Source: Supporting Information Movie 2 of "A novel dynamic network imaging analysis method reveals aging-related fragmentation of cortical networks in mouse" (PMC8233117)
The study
The authors adapt CommDy, a dynamic community-detection method from social network analysis, to flavoprotein autofluorescence imaging (an intrinsic mitochondrial signal linked to neuronal activity) of cortex from young and aged CBA/CaJ mice.

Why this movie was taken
It is the aged example (22 months), paired with a movie from a young animal (5.5 months). It should show one spontaneous paroxysmal depolarization in a brain slice containing auditory cortex, bathed in the GABA-A blocker SR95531 (1 µM). The grey background appears to be the slice image. Coloured pixels are the analysis overlay, not a dye: each colour is one community of pixels with correlated signals, with 20 colours for the top 20 communities. Correlations used a sliding 50-frame window (threshold 0.7) on data acquired at 71 frames per second. Single panel; no clock or scale bar visible in the frames supplied; the time between movie frames is not stated.

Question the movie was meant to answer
How are the pixel communities arranged across the slice during the event, and how does their membership change over time?

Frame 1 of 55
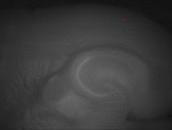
This is a living brain slice from a 22-month-old mouse. Neocortex, including auditory cortex, arches from the pial edge down to a dark band that is probably the subcortical white matter. Beneath it lies the hippocampus, where the pale curved line is probably a cell or dendritic layer.

Cortical pyramidal cells excite one another through dense local connections within and between layers and columns, and GABAergic interneurons normally keep that excitation brief and local. SR95531 blocks GABA-A receptors, so a chance burst can recruit its neighbours into a paroxysmal depolarization, a synchronous discharge of many cells. Firing raises energy demand and calcium entry; mitochondria respond by oxidizing their flavoproteins, which then fluoresce more. The signal is therefore metabolic and lags the spikes. The overlay marks tissue whose signals rise and fall together over about 0.7 s, so it reports shared timing, not firing strength. The experiment asks how the aged cortex divides into such groups, and how stable they are.

At this moment the network shows almost no widespread coordination: only a faint, tiny community sits in the cortex toward the pia, and the rest is unmarked. This could be an early focus or a chance correlation; one frame cannot decide.

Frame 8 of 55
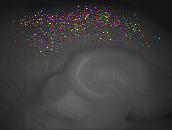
The cortex is being drawn into a paroxysmal depolarization: freed from GABA-A inhibition, pyramidal cells probably recruit one another through recurrent and horizontal connections, and the mitochondrial signal follows. Coordinated tissue first appears as separate patches in the outer cortex, then joins into a band along the pia, thickens and reaches deeper, earliest on one flank. The first faint community does not seed this growth, so it was probably a chance correlation.

This order need not be the spike route. In other disinhibited slices discharges often start in deeper layers and cross cortex quickly; here the correlation window fills gradually with the event, and stronger superficial signals may pass threshold first.

Neighbouring sites belong to different communities, intermingled rather than forming clean columns or layers. Small timing differences between local groups could cause this, as could pixel noise. The hippocampus stays unmarked, suggesting the event is confined to neocortex, unless the analysis excluded it.

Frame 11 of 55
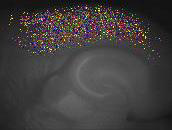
The paroxysmal depolarization now engages nearly the full thickness of this stretch of cortex. Deep-layer tissue joins the superficial band, gaps within it fill, and sparse recruitment continues around the curve of the cortex on both flanks. Vertical connections between superficial and deep pyramidal cells, together with horizontal axons, probably bind the layers into one discharge. The mitochondrial response outlasts the spikes, so some of this filling may simply be slower or weaker sites crossing the correlation threshold.

The inner limit follows the arc of the white matter, as expected if the signal comes from grey matter, where synapses and dendrites impose most of the energy cost. A slice-wide drift in light or position should have marked the hippocampus too, unless it was masked.

Joining the event does not merge the communities. They stay finely intermingled, and the larger single-community patches of the outer cortex seem to break up, suggesting that sites change partners as local response timing shifts; noise and video compression could exaggerate this.

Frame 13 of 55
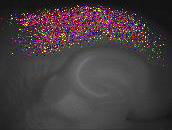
The cortex keeps recruiting while the sites already in the event regroup. About 30% more sites are marked over this interval, most of them filling the outer layers toward the pia and the broader flank, with a smaller gain down the hippocampal flank. At the same time a few related-looking communities come to dominate the outer and middle cortex along most of the arc, where many groups were evenly mixed before, and the shift is already under way one frame earlier. This qualifies my earlier remark that joining does not merge communities: membership is now consolidating, though minority sites remain scattered throughout.

Probably, as recurrent excitation engages the whole stretch, distant sites share the same mitochondrial rise, and that common waveform outweighs local timing differences as it fills the correlation window. The same filling would lift weaker sites over threshold, so recruitment and consolidation may be two effects of one growing signal. Dominance by several groups rather than one suggests that subtle differences persist, although compression blurs similar communities together.

The deepest cortex beside the white matter stays more mixed and more thinly marked, perhaps because its response is weaker, noisier or later. The hippocampus remains unmarked.

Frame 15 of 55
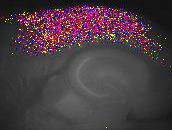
The cortex keeps consolidating: the few dominant communities now hold more of the outer and middle layers and extend into deep cortex on the broader flank, while a thin strip beside the white matter above the hippocampus stays mixed. That strip is nevertheless filling fast, from under half of its sites marked to about two-thirds. Deep sites are therefore joining the shared response late, probably because their mitochondrial rise is slower or weaker and needs more of the correlation window to stand out from noise. Single sites still change partners from frame to frame, so the communities remain interleaved rather than becoming columns or layers.

Recruitment has nearly stopped only in the outer and middle crown, where almost every site is already marked. It continues in deep cortex and down the hippocampal flank, where marked tissue thickens and follows the cortical curve. Horizontal excitation could be carrying the discharge outward, or weaker edge signals may just be crossing threshold.

A tiny cluster also appears far below the hippocampus, probably by chance. It suggests the analysis was not limited to cortex, making a mask a less likely reason for the unmarked hippocampus.

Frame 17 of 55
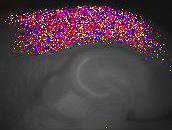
The discharge's shared metabolic response is still gaining cortex at its margins, while the core stops becoming more uniform. On the flank that curves down beside the hippocampus, scattered sites fill into a thicker band following the cortical arc, and deep cortex on the broader flank is more solidly occupied. Recruitment there progresses over successive frames, as expected if horizontal excitation reaches weaker or later-responding tissue, though a gradual threshold crossing would look the same.

In the core, the dominant communities spread a little further at first, then other groups become more evident among them, especially in the middle layers of the broader flank. Consolidation has therefore paused or begun to loosen. Probably local differences in the peak or recovery of the mitochondrial signal are entering the correlation window, but one frame of remixing could be turnover.

The cluster below the hippocampus persists in place, which weakens my chance explanation, although overlapping windows would prolong even a spurious correlation.

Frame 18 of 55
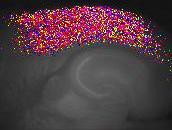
The cortex returns to greater uniformity: the dominant communities retake the middle and deep layers of the broader flank, where other groups had become more evident one frame earlier. That remixing was therefore turnover, not the start of the network breaking apart. Probably the whole stretch still shares one large mitochondrial response, and sites with nearly identical time courses are easily reassigned between similar groups as the correlation window moves. The balance among the leading groups also shifts over much of the cortex at once, which suits a change in the common waveform better than a local wave of firing, though community matching between frames could contribute.

On the flank curving down beside the hippocampus, sparse sites reach slightly farther along the cortical arc, so late recruitment or threshold crossing continues there. The deep border above the hippocampus remains mixed.

The tiny cluster below the hippocampus has gone, restoring chance correlation as its likeliest explanation; the hippocampus itself stays unmarked.

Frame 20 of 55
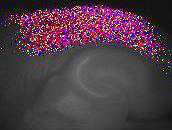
The cortex holds its uniform grouping only briefly, then shifts its balance again. Within about one frame, the leading communities give ground to others through much of the stretch. The new mix is not even: one set gains most over the crown of the arc and the flank beside the hippocampus, while the broader flank keeps more of the earlier groups. Probably the shared mitochondrial rise is nearing its peak or slowing, so regional differences in timing now separate sites that a common upstroke had bound together. A switch this abrupt could instead be relabelling between similar communities, so it is not yet evidence of break-up. Nearly every site in the outer and middle core stays assigned throughout, so sites are changing partners rather than leaving the event.

Meanwhile, the flank beside the hippocampus fills steadily through its thickness, consistent with late recruitment or weak responses crossing threshold. The event therefore still gains tissue at its edge while its core regroups. The hippocampus remains unmarked.

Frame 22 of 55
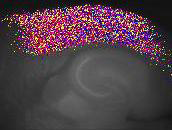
The cortex keeps its extent while its uniformity starts to slip: the leading communities and their close relatives still hold most of it, but other groups gain ground over the crown and the flank beside the hippocampus by the end of the interval. The earlier groups first regain a little ground over the crown, softening the regional split described in my last note without erasing it. Throughout, the broader flank keeps more of the earlier groups than the flank beside the hippocampus, with no sharp border between them.

Probably all this tissue still shares one large mitochondrial response, but its rise is slowing, so small regional differences in peak or early recovery carry more weight in the correlation window. Pixel noise would also matter more once the common slope flattens, and a reversal this fast still allows relabelling.

Deep cortex on the broader flank joins the groups above it more fully, as expected of a late or weak response. At that flank's superficial tip, sparse sites reach slightly farther along the pia, while the hippocampus stays unmarked.

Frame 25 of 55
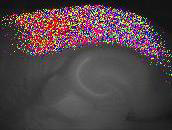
The cortex now divides more clearly into regions while staying within almost the same borders. On the broader flank, one set of groups takes over much of the cortex and holds for about two frames, though the mix around it loosens, before another set replaces it in the same tissue. The crown and the flank beside the hippocampus instead break into a finer mix of many groups. Relabelling alone could swap names but would not make one stretch uniform and its neighbour mixed, so the regional split I had treated cautiously now looks more real.

Probably the broader flank's sites still share a strong mitochondrial time course, through dense local excitation or simply a larger signal, while elsewhere the response is flattening or recovering at varied times, or noise weighs more.

Sites at the far end of the hippocampal flank become denser, so marginal tissue still joins as the core diversifies. The hippocampus remains unmarked.

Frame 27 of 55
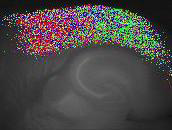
The cortex now splits into two coordinated territories side by side. The crown and the flank beside the hippocampus, finely mixed before, gather in two steps around their own leading communities: one set becomes more evident there, then another replaces it and strengthens. The broader flank keeps much of its earlier set, though other groups increasingly dilute it. This corrects my suggestion that noise or varied recovery explained the mixed side, since many of its sites now share a time course.

The division runs through most of the cortical depth, so it separates neighbouring stretches more than layers. Vertical connections probably keep the layers of each stretch in step, while horizontal delays or different recovery rates set the stretches apart. An areal border is possible, but the broad, interleaved transition also fits a smooth timing gradient that the analysis cut in two.

The event's extent barely changes, so this is regrouping rather than recruitment; the hippocampus remains unmarked.

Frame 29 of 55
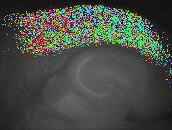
The two territories are losing their separation, because the broader flank is giving up its shared grouping while the other territory spreads. Groups that led the crown and the flank beside the hippocampus now reach through the middle and deep layers toward the broader flank, where the former leaders shrink in two steps to remnants, the clearest in deep cortex. The hippocampal flank stays comparatively coherent, although a second group gains ground there.

A boundary that moves and dissolves this quickly argues against a fixed areal border and favours the smooth timing gradient I proposed. Probably the broader flank is passing its mitochondrial peak or flattening, so its common waveform weakens in the correlation window, while some of its sites come to match the time course of their neighbours. Renewed noise or relabelling could add to the mixing.

The coordinated area barely changes, with at most slight thinning at the broader flank's superficial tip, so the event is reorganising internally rather than clearly retreating.

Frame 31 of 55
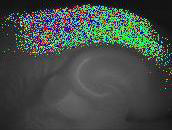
The two territories separate again, with new memberships. After a well-mixed intermediate step, one group consolidates strongly in the middle and deep layers of the hippocampal flank and extends under the crown. On the broader flank, the former leaders' deep remnant breaks up and a different set becomes more common in the outer and middle layers, though it stays diluted. I read the last loss of separation too strongly as evidence against a fixed areal difference: a split returning in roughly the same place suggests a lasting regional bias, although a timing gradient still fits.

The transition is oblique, with the hippocampal flank's group reaching farther toward the broader flank in deep cortex than near the pia. Probably deep sites share a slower mitochondrial time course across neighbouring stretches, while superficial responses there peak or recover differently; relabelling could still contribute.

A few sites appear farther down the hippocampal flank, too sparse to prove spread. Otherwise the extent holds, and the hippocampus remains unmarked.

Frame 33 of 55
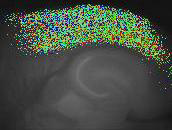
The cortex's side-by-side split weakens again without vanishing, and a difference with depth grows alongside it. The hippocampal flank's leading group first holds its deep territory and extends farther through deep cortex toward the broader flank; by the end that compact core breaks up, and its members or close relatives are scattered across the crown and much of the broader flank. A different set becomes common in the deep layers from the crown down the hippocampal flank, with some in deep cortex of the broader flank, while the broader flank's own set shrinks to a diluted patch in the outer and middle layers.

Probably neighbouring stretches are drawing closer in the phase of their mitochondrial response, so smaller differences in peak or recovery between superficial and deep sites start to show beside the regional one. This would fit the slower deep time course I suggested, but one frame of layering could be turnover or relabelling.

The sparse sites far down the hippocampal flank first multiply, then fall to a handful, some holding their place; overlapping windows could prolong even these. The main extent holds, although the deepest strip and pial tip of the broader flank thin slightly.

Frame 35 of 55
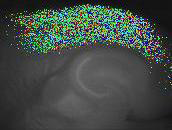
The cortex abandons the particular depth-related grouping within about one frame, and little depth difference is left by the end, so the layering in my last note was probably turnover rather than a stable difference between superficial and deep circuits. The deep set along the crown and hippocampal flank disperses while the broader flank's diluted patch breaks up, leaving a fine mixture.

A weak side-by-side bias persists through this, with its members exchanged. Groups resembling those that had marked the broader flank now become common down the hippocampal flank, while relatives of the crown's groups are more evident in the outer and deep layers of the broader flank.

This apparent exchange suggests that membership follows the changing phase of each stretch's mitochondrial response rather than fixed wiring: one flank may be reaching a time course the other has left. Relabelling between similar communities could also produce it. The recurring regional bias looks sturdier than any community's identity.

Most of the event's territory holds, but the deepest strip of the broader flank goes on thinning, from about two-thirds to half of its sites. Weak marginal responses may therefore be the first to fall back below threshold.

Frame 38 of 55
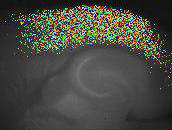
The thinning at the margins is now plain and has spread beyond the deepest strip, while the core reshuffles again. Broader-flank cortex loses sites in its outer layers and further along its deep border, and unmarked gaps open between sites. The far part of the hippocampal flank also looks sparser. These losses build over several frames, so they look more like early retreat than flicker, though the main arc of cortex is still occupied. Probably the steep shared mitochondrial rise is leaving the correlation window, so weaker marginal sites fall below threshold first; sites dropping out of the top 20 communities would look the same.

The side-by-side bias first sharpens a little, with one set on the broader flank and crown and another down the hippocampal flank. A new set then appears over the crown and reaches the hippocampal flank, replacing its leaders, while the broader flank keeps a diluted remnant. This again fits the changing phase of a common response better than fixed circuits, although relabelling remains possible. The hippocampus stays unmarked.

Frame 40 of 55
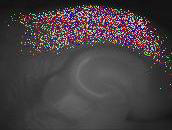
The cortex keeps losing coordinated tissue at its margins, while the core passes to new communities. Broader-flank cortex thins further at its outer end and along its deep border, and fewer sites remain down the hippocampal flank, which strengthens my reading of an early retreat. Probably the shared mitochondrial rise is leaving the correlation window or flattening, so weak edge sites drop below threshold first; this does not show that firing is ending now, because the metabolic signal lags the spikes.

In the core, the set that had just appeared over the crown disperses through a mixed step, with its replacements first evident in deep cortex of the hippocampal flank and in patches elsewhere. They then spread across the crown and into the broader flank, where they thin out toward its shrinking end. The side-by-side bias therefore weakens: most surviving sites seem to share a phase of the response again, although relabelling could produce so quick a turnover. The hippocampus remains unmarked.

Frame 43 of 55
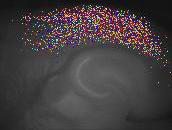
Coordination is now being lost from within the cortex as well as at its margins. Broader-flank cortex thins progressively through its middle layers, leaving sparser sites between a remnant along the pia and another in deep cortex. Gaps also open at the deep border above the hippocampus and, by the end, across the crown. The crown and near hippocampal flank remain the densest, so the retreat is uneven. Probably the mitochondrial response is flattening or leaving the correlation window at different times along the cortex; a smaller signal on the broader flank would look similar, and neither shows where firing stopped first.

The surviving core changes groups again. One set strengthens over the crown and hippocampal flank, then is diluted by relatives that also reach the broader flank. By the end those relatives favour the hippocampal flank and outer crown, while others are commoner in middle and deep broader-flank cortex. The regional bias I called weakened thus returns faintly, though relabelling could contribute.

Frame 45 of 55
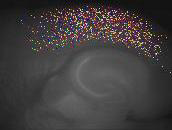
The cortex is now losing coordination throughout the event, including the crown and near hippocampal flank that had held out longest. Sites thin across the depth of both over two successive steps, leaving many isolated by gaps, while the broader flank's pial remnant breaks up and its middle layers stay sparse. Probably the shared mitochondrial rise is leaving the correlation window across the whole stretch, so noise pulls even strongly responding sites below threshold. Because loss is scattered as well as marginal, it looks less like a front closing inward than a common signal fading site by site, although communities splitting and dropping out of the top 20 would also open gaps.

The groups that favoured the hippocampal flank disperse through a mixed step, and another set becomes common there, while different groups mark the middle and deep layers between crown and broader flank. The faint regional bias therefore outlasts its members again, though relabelling remains possible.

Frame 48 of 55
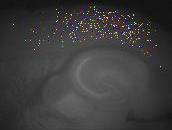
The coordinated response is now collapsing across the cortex, with sites lost at every step. The broader flank fails most completely: its outer layers empty and only scattered sites remain in its middle and deep layers. The crown and near hippocampal flank thin to isolated sites but still hold most survivors, chiefly in the outer and middle layers, as the deep border above the hippocampus pulls back toward the pia.

That deep strip joined late and is leaving early. A merely delayed response should have left late too, so a weaker or noisier one now seems likelier than the slow deep time course I proposed. Probably only sites with large mitochondrial signals still exceed noise as the shared rise leaves the correlation window. Synaptic inhibition through GABA-A receptors is blocked, so other brakes, such as potassium currents or synaptic depression, probably ended the firing earlier, unseen here.

The survivors are mixed and too sparse to test the regional bias.

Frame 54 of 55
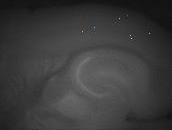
The cortex returns to almost the uncoordinated state in which the movie began: the paroxysmal depolarization no longer imposes a common time course on its mitochondria. Loss is steepest early, when the crown breaks within about two frames from scattered sites into isolated clusters, then slows to a tail. The broader flank empties first, leaving a few sites in the outer and middle layers of the crown and near hippocampal flank.

Probably the shared mitochondrial rise has now left the correlation window. This does not mean that metabolism is back at rest: in other preparations flavoprotein oxidation is followed by a slower reduced phase, and so gradual a recovery might not exceed noise within 0.7 s. Some survivors stay in place for several frames, but overlapping windows could prolong even chance correlations.

Across the event, the cortical territory proved far steadier than community membership, and the hippocampus never visibly joined.

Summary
With GABA-A inhibition blocked, recurrent excitation among cortical pyramidal cells can drive a synchronous paroxysmal depolarization. Mitochondria follow with delayed flavoprotein oxidation, so the overlay maps shared metabolic timing rather than spikes. Frame numbers serve as times, because the interval is unstated.

The cortex begins almost uncoordinated (frame 1). Coordinated patches join along the pia by frame 8 and reach nearly the full cortical thickness by frame 11, but only about half of the eventual sites are marked then; recruitment continues to a peak near frame 25. A few dominant communities lead across most of the arc during frames 13–18. From frames 20–25 this uniformity breaks down, and by frame 27 the broader flank and the crown with the hippocampal flank form two territories. Memberships then turn over repeatedly through frame 35, while the broader flank's deep border already thins. Retreat is plain by frame 38, spreads through the core by frame 45, and leaves isolated clusters at frame 54. Probably the shared mitochondrial rise fills the correlation window and then leaves it. If each movie frame is one acquisition frame, the whole episode is about as long as the 50-frame window, so its duration may say little about how long firing lasted.

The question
The movie answers this partly. Communities occupy a continuous arc of neocortex and spare the hippocampus. They are finely intermingled, with broad regional biases rather than clean columns or layers. Frame 17 shows a few groups dominating most of the arc, frame 27 two side-by-side territories, and frame 38 a new mixture. Membership therefore changes within a few frames, while the occupied territory is much steadier until retreat (mainly frames 38–54).

The young partner movie also starts in outer cortex and largely spares the hippocampus, but around its frames 30–45 it forms large, solid territories that persist for many frames. This aged slice never does, and similar compression cannot explain that contrast. Individual sites still cannot be followed reliably, because relabelling, the top-20 limit and overlapping windows obscure true switching. One event from each age cannot establish an effect of age.

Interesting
1. The split between broader flank and hippocampal flank returns with different members (strongest at frame 27, again at 31, faintly 43); at 27 position along the cortex matters far more than depth. The broader flank also joins and leaves earlier: the midpoint of its marked period comes about 2–4 frames before that of the hippocampal flank. This favours a timing gradient, perhaps from horizontal spread, though an areal difference remains possible. Confidence is moderate that the bias recurs, low on its cause. Repeated events, raw traces and anatomical area markers would test it.

2. Deep cortex above the hippocampus joins about 2–5 frames later than the middle layers and drops out 2–3 frames earlier, with nearly the same midpoint. That suggests a weaker or noisier response rather than merely a delayed one. Confidence is moderate. Layer-by-layer amplitude and noise, with laminar recordings, would separate these.

3. The hippocampus never visibly joins, although the blocker bathes the whole slice. Cut connections, too little drive or a subthreshold signal could explain this; a mask seems less likely, since a small cluster appeared below the hippocampus (frames 15–17) and the young movie marks sparse sites within it. Confidence in the absence of marking is high, in true silence low. Simultaneous field recordings and unthresholded hippocampal fluorescence would tell.

